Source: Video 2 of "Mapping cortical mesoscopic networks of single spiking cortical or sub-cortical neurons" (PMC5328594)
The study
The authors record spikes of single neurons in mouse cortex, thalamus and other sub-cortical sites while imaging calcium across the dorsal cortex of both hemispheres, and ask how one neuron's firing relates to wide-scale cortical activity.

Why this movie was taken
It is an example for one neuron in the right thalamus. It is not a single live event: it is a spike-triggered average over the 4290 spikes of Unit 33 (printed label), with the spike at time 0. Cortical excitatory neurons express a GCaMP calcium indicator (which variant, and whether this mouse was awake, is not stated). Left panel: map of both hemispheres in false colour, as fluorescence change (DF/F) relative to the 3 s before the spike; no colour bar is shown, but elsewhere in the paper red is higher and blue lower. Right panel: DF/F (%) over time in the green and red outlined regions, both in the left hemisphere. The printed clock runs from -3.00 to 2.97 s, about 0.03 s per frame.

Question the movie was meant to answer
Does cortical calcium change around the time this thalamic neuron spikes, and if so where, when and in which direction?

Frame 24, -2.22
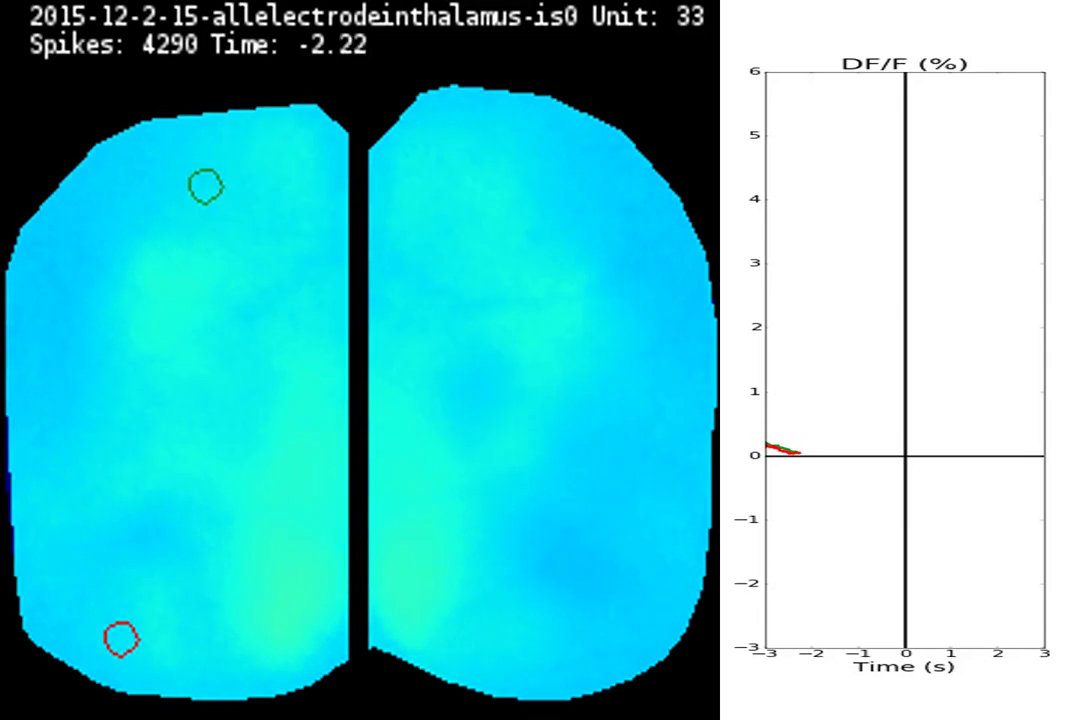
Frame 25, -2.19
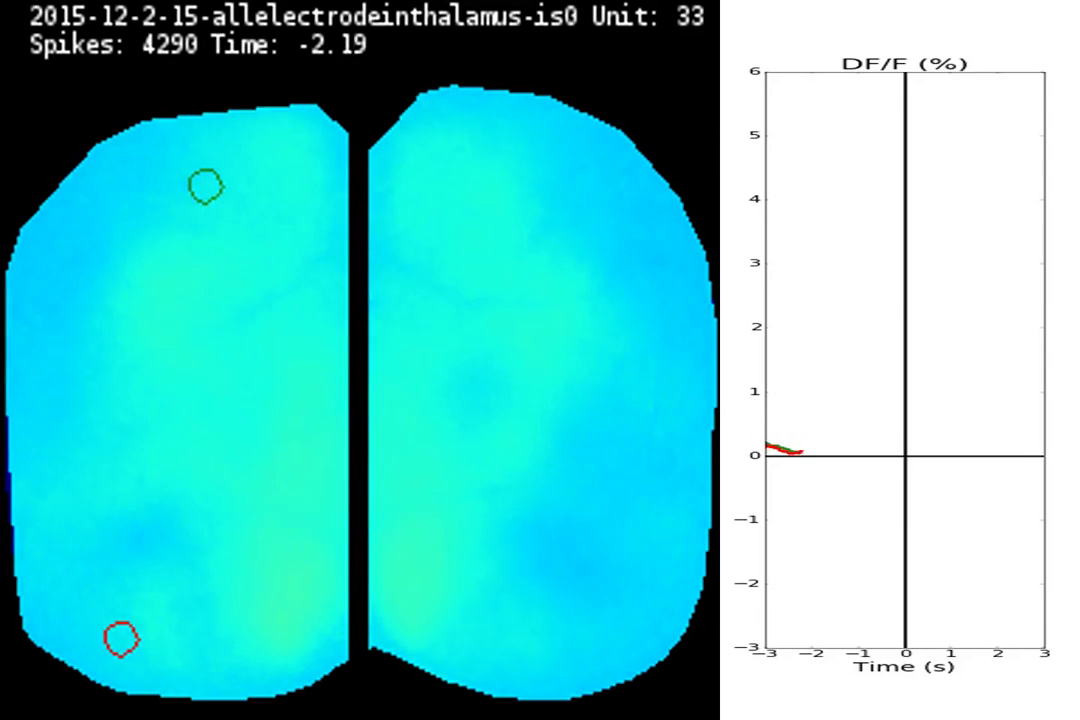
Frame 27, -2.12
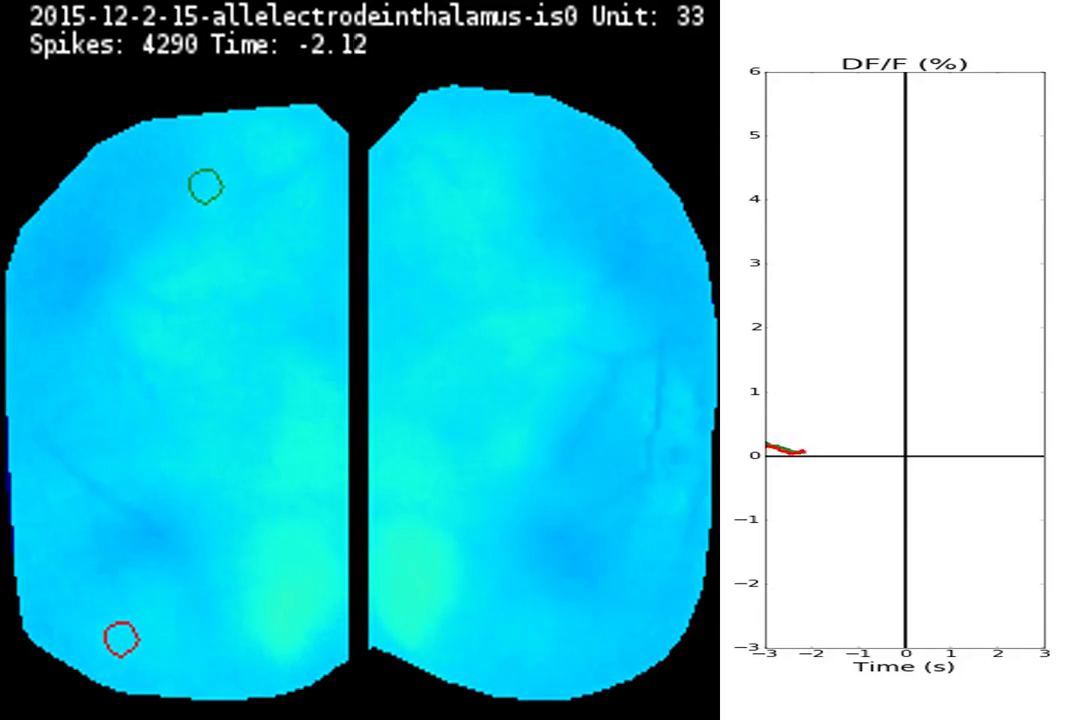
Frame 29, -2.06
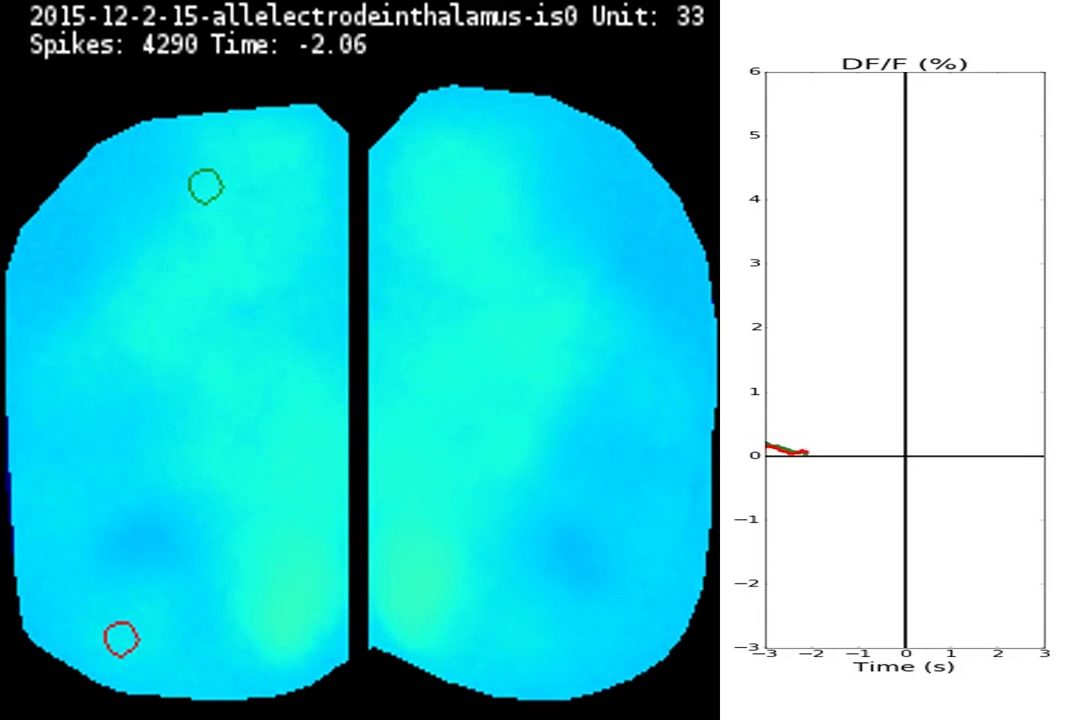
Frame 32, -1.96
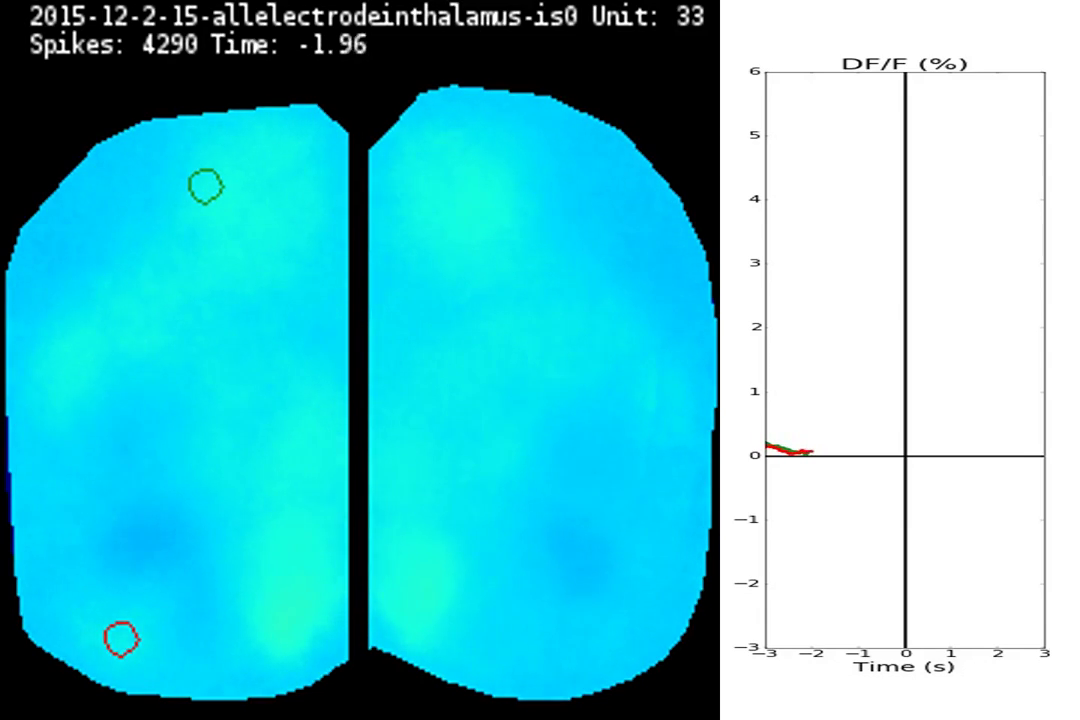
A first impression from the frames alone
A discrete mid-cortex node, often stronger on the side of the recorded neuron, changes sign around the spike. Seen: the same round spot is a local low at about -2.2 s, a focal low at -1.31 s, a local high at -0.13 and -0.03 s while frontal cortex is rising, and a local high again at 2.4 to 2.8 s. The right spot is usually the clearer one, although the anterolateral response is stronger on the left, so a global left gain cannot explain it. Inference: it may be the cortical area most closely connected with this right thalamic neuron, hidden beneath a much larger bilateral state change. Its recurrence at one place suggests a real cortical area, but its amplitude is small and neither outlined region samples it.

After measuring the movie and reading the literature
Faint limb-cortex patch, not clearly tied to spikes
A small patch of mid cortex, probably the hindlimb touch area, does get slightly brighter and dimmer than its surroundings in this one thalamic-neuron average, but mostly on both sides together and as strongly seconds away from the spike as at the spike, so a special link to the neuron is not shown.

The movie averages cortical calcium around 4290 spikes of one right thalamic neuron. The reader noticed a small round patch in mid cortex, clearer on the right, dark before the spike, bright at the spike, and bright again at about 2.5 s. Is this a cortical area specially tied to the recorded neuron? The decisive test, shuffled spikes from this recording, cannot be run from the movie.

The patch is there. After turning colours into numbers and subtracting local surround, the right extremum falls at one place in 11 of 16 tested frames. The local pattern around it inverts between early and spike-time frames (correlation -0.75 to -0.90) and returns at 2.6 s (+0.74). At -1.31 and 2.43 s, two of the reader's moments, the fine-scale extremum lies elsewhere. Contrast is only 0.02-0.05% DF/F, against 1.2-1.3% in the frontal response. That exceeds frame noise but is a few colour steps.

The meaning given to it is not supported. The right patch deviates as much far from the spike (+0.034%) as near it (+0.037%), and a phase-randomised test, with little power in 6 s, gives p=0.20. A third of 311 sites swing as far in both directions. The left patch follows the right at r=0.8; the right is larger in 63% of frames. Removing frontal and global signals leaves the fluctuation, so it is not a frontal shadow; adding the left partner explains 75% of it and leaves under 0.01% around the spike. Against this reading, the patch ranks at 0.92-0.99 among 182 control sites from -0.47 to -0.03 s, and a right excess of about 0.025% remains at 0 s.

Other neurons involve this area too. In Video 3 the strongest right site is at nearly the same coordinate; Video 4 has a large overlapping patch, brighter on the right around the spike, though its peak is elsewhere. Video 1, a barrel-cortex neuron, lacks it. That is two of two other thalamic movies loosely, one strictly, without registration. The paper plots such spots for VPL neurons and a limb-cortex dip and rise around thalamic spikes. For what appears to be this neuron, Figure 6B shows nothing there at its scale.

The simplest account, inferred rather than shown, is that limb somatosensory cortex, active on both sides in spontaneous activity, leaves a faint residue in this average. Hindlimb identity rests on position. A very weak spike relation, or a blood-volume contribution, which the paper puts at up to a tenth of the peak, is not excluded. The finding is an ordinary, weak instance of a known kind of map.

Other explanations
(1) Right patch is the cortical area most closely connected with this right thalamic neuron. For: small right excess at -0.13 to +0.07 s; VPL neurons in Fig 3C show a spot here that is clearest on the right. Against: the anterolateral response is roughly 25-30 times larger (1.2-1.3% against 0.04-0.05%); the patch is no stronger near the spike than far from it; adding the left partner to shared signals explains 75% of its variance, leaving +0.006 to +0.009 near the spike, though -0.025 remains at -2.22 s. About 7%.
(2) Vessel, display or compression artefact. For: only 4-6 colour steps; speckle in the right lateral window. Against: round, bilateral, smooth in time, and matching an area of large amplitude in another movie. About 5%.
(3) Haemodynamic signal. The paper says blood correction changes peaks by no more than a tenth of maximum; 0.03-0.05% against 1.3% falls inside that range and there is no reflectance channel. Not excluded; about 10%.
(4) Edge of the frontal response or surround-subtraction ringing. Regressing out global and anterolateral signals removes only 4% of the variance; about 3%.

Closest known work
PMC5328594 (source, opened): nearest. Same kind of mid-cortex limb spot in thalamic spike-triggered maps, bilateral or clearest on the right, and biphasic limb-cortex dynamics. Differs: there it is a main peak, here a faint secondary fluctuation. All that is left as new is this small secondary residue in one neuron's average.
PMC10645427 (Mesotrode, passages opened): same method, chronic; thalamic maps cluster into lateral-anterior and medial cortex; a midbrain neuron's map covers limb and trunk areas of both hemispheres; no hidden ipsilateral node in the passages read.
PMC10169982 (not opened, abstract only): VPL projection to hindlimb S1, an anatomical route. 
PMC7026117 (not opened, abstract only): spontaneous motifs in limb and barrel cortex.

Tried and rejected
Surround subtraction at two scales; disc-minus-ring against 182 control sites; fixed-site test in three other movies; regression on global, anterolateral and mirror signals; phase randomisation; near/far comparison. A pure display artefact was judged unlikely. Spike-locking and right-specificity were not upheld. Positive control: the same local-contrast measure ranks this coordinate at the 99th-100th percentile in Video 3 (+0.07 of the colour range at 0.31 s). The script in a check stopped part-way (drawn ROI in Video 3) and was rerun in a check.

